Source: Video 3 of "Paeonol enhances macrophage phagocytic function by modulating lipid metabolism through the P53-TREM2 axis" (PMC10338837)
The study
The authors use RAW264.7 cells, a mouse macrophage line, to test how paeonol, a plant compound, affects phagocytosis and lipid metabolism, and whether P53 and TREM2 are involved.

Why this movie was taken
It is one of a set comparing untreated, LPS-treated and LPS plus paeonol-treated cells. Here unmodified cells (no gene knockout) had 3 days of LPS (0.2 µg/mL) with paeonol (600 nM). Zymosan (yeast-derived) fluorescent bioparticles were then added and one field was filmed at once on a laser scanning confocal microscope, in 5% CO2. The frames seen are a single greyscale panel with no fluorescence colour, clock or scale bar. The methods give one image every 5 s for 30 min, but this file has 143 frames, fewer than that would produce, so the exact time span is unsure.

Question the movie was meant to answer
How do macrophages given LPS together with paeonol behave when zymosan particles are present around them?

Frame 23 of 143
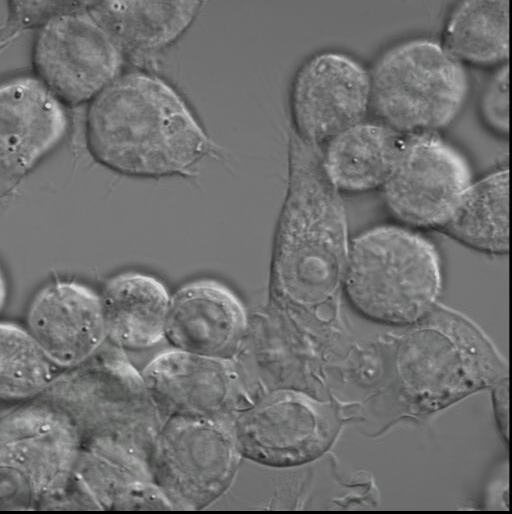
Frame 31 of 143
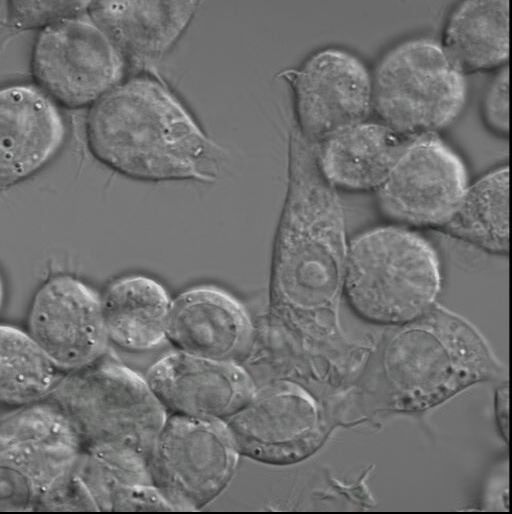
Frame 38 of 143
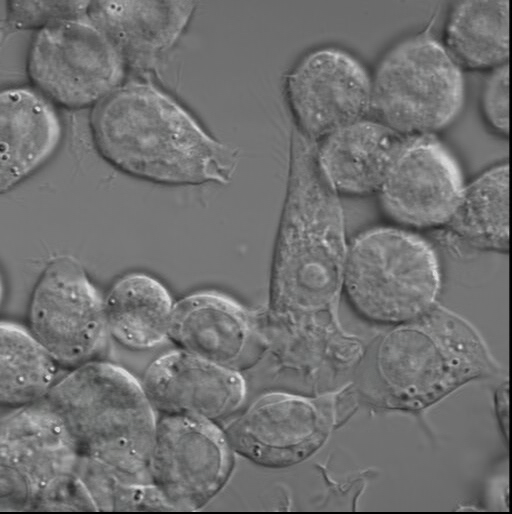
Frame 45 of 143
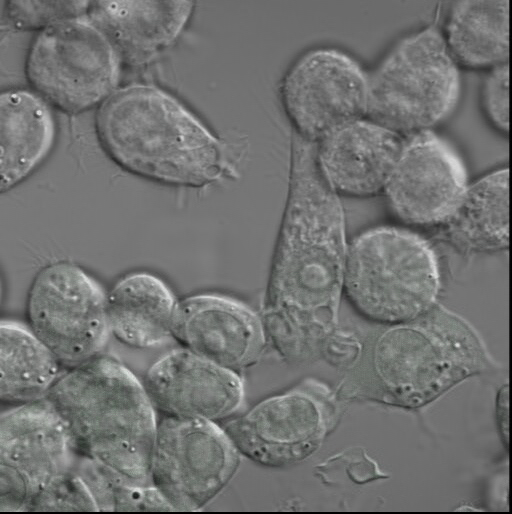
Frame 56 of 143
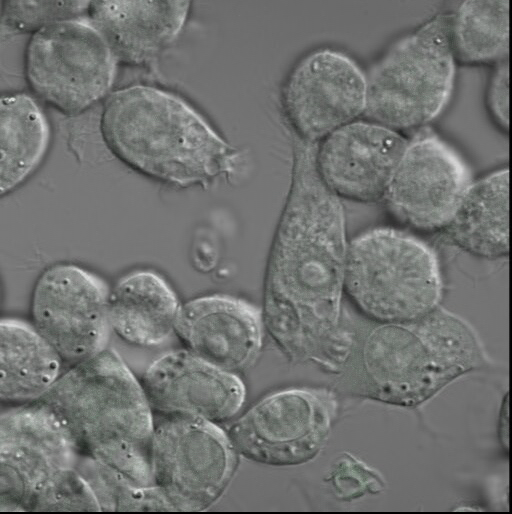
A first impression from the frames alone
A particle covered at a two-cell contact reappears inside the neighbour and not in the cell whose fold held the site. Seen: the right-hand particle disappears between the two cells' edges by about frames 23-31. The long cell keeps a rounded fold there until about frames 49-56. At frames 82-90 the long cell's lobe overlaps the neighbour again, and a round compartment with a grainy core appears in the neighbour's tip, then leaves with that cell. Inference: the particle may have been contested and won by the neighbour, left as a half-closed cup and taken over, or passed across the contact together with some membrane. A simpler reading is that the neighbour took it from below early on and it stayed out of focus for about 50 frames. Macrophages are known to compete for and share targets, but handover of an opsonin-free yeast particle within minutes would be worth documenting.

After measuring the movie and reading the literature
Yeast particle ends up in neighbouring macrophage
In one event, a yeast particle first gathered into the folds of one macrophage was later carried away inside a touching neighbour, which may have taken it before the first cell finished swallowing it.

What is missing comes first. This is one event in one pair of cells, filmed in one optical plane. Membrane labels, z-stacks and an outside-only stain, which would show who had sealed what, do not exist here. In the other movies 0 of 4 followed uptakes change owner.

Two zymosan particles lie in front of a long macrophage. The left one later sits in that cell as a round compartment with a grainy core, seen from about frames 53-59. The right one is lifted and blurred among the long cell's ruffles at frames 22-25, next to a neighbour's thin edge. From frame 34 to about 66 a round compartment with a curved core lies in the long cell's lobe and moves with it. Its core is much less sharp than that of a free particle, so its identity rests on a continuous track and not on appearance.

A weak green channel from frame 45 helps, because the neighbour is brighter than the long cell. The compartment lies outside the neighbour's bright footprint at frames 46-70. Against random spots in the long cell, the site is distinctly dark at frames 58-75, marginal at 46-51 and not dark at 52-57; a gap between cells would look dark too. The neighbour's tip has no hole at frames 46-63. Then the lobe shrinks, the dark site goes, and a grainy compartment comes up in the neighbour at frames 79-94, ringed by its cytosol, and leaves with it.

So the observation holds. Uptake by the neighbour before frame 31, hidden by focus, is unlikely though possible. The likeliest reading, at about 42%, is that the neighbour took the particle from an unfinished cup. A particle lying in the cleft and never enclosed by the first cell is a close rival at about 27%; in movie 1 a particle stays out of focus for tens of frames before one cell swallows it. Green brightness cannot time sealing: the left particle ends brighter, but the right one is brighter at frames 88-99. Nothing shows a sealed phagosome or membrane crossing over.

The paper says only that these cells complete phagocytosis, and Figs 1 and 3 show end-point counts. The nearest result is microglia taking dying cells from Müller glial cups; neutrophils passing zymosan to macrophages is also known. What is left as new is a possible case between two like macrophages with an inert particle. No link to paeonol can be drawn.

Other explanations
(a) The particle lay in the cleft, or on top of the cells, and was never properly enclosed by the long cell; the neighbour took it late. About 27%. For: blurred core, a dark site is also what a gap gives; movie 1 shows a particle staying out of focus above a cell for tens of frames before it is swallowed by that cell. Against: the round compartment is outlined and moves with the long cell's lobe.
(b) The neighbour took it by about frame 31 and it stayed out of focus. About 12%. Against: no dark hole or compartment in its tip at frames 46-63. For: a thin green section could miss a body above it.
(c) A sealed phagosome was handed over, with or without membrane. About 7%. No sign of sealing and no membrane marker; not excluded.
(d) The lobe compartment was a macropinosome or folded ruffle unrelated to the particle, or the final body is another particle. About 12%. For: weak core contrast. Against: the final core matches P1's phagosome and no third particle is seen near the site.

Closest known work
Nearest: PMC10820749 (opened, passages). In zebrafish retina, Müller glia form a cup around a dying cell and microglia commandeer it; wrestling and lateral passing between Müller cells are described. Same: cup by one cell, uptake by another. Differs: glia, apoptotic cargo, in vivo.
PMC6746390 (opened, passages). Neutrophils hand fungal spores and zymosan to macrophages by tethered contact, also with mouse cells in vitro. Same: zymosan, living cells in contact. Differs: neutrophil donor with already swallowed cargo; no macrophage-to-macrophage transfer of A. fumigatus conidia seen there, though that paper says it was described earlier.
PMC1976318 (opened, passages). Live Cryptococcus moves between macrophages, 4 events in 177 human cells. Differs: live pathogen in a closed compartment.
PMC9302974 (abstract only). Dragotcytosis: expulsion followed by uptake, fungal-driven.
Left as new: a possible takeover of an inert particle between two macrophages of one line before the first has sealed, n = 1.

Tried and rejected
Splices or dropped frames: only three 1-row shifts. Final compartment is P1: rejected, both seen at once. Green brightness as an acidification clock: dropped, because P2 is brighter than P1 at frames 88-99 and free particles are green in movie 4. The paper names pHrodo zymosan only for Fig. 3, so the dye here is uncertain. Dark-hole test: passed in frames 58-75, marginal in 46-51, failed in 52-57. DIC radial profiles to prove identity: too noisy at frames 37-59. Repeats: 0 of 4 other uptakes. Eight literature searches on shared or transferred targets found no macrophage-to-macrophage takeover of zymosan; they cover only open papers' titles and abstracts.

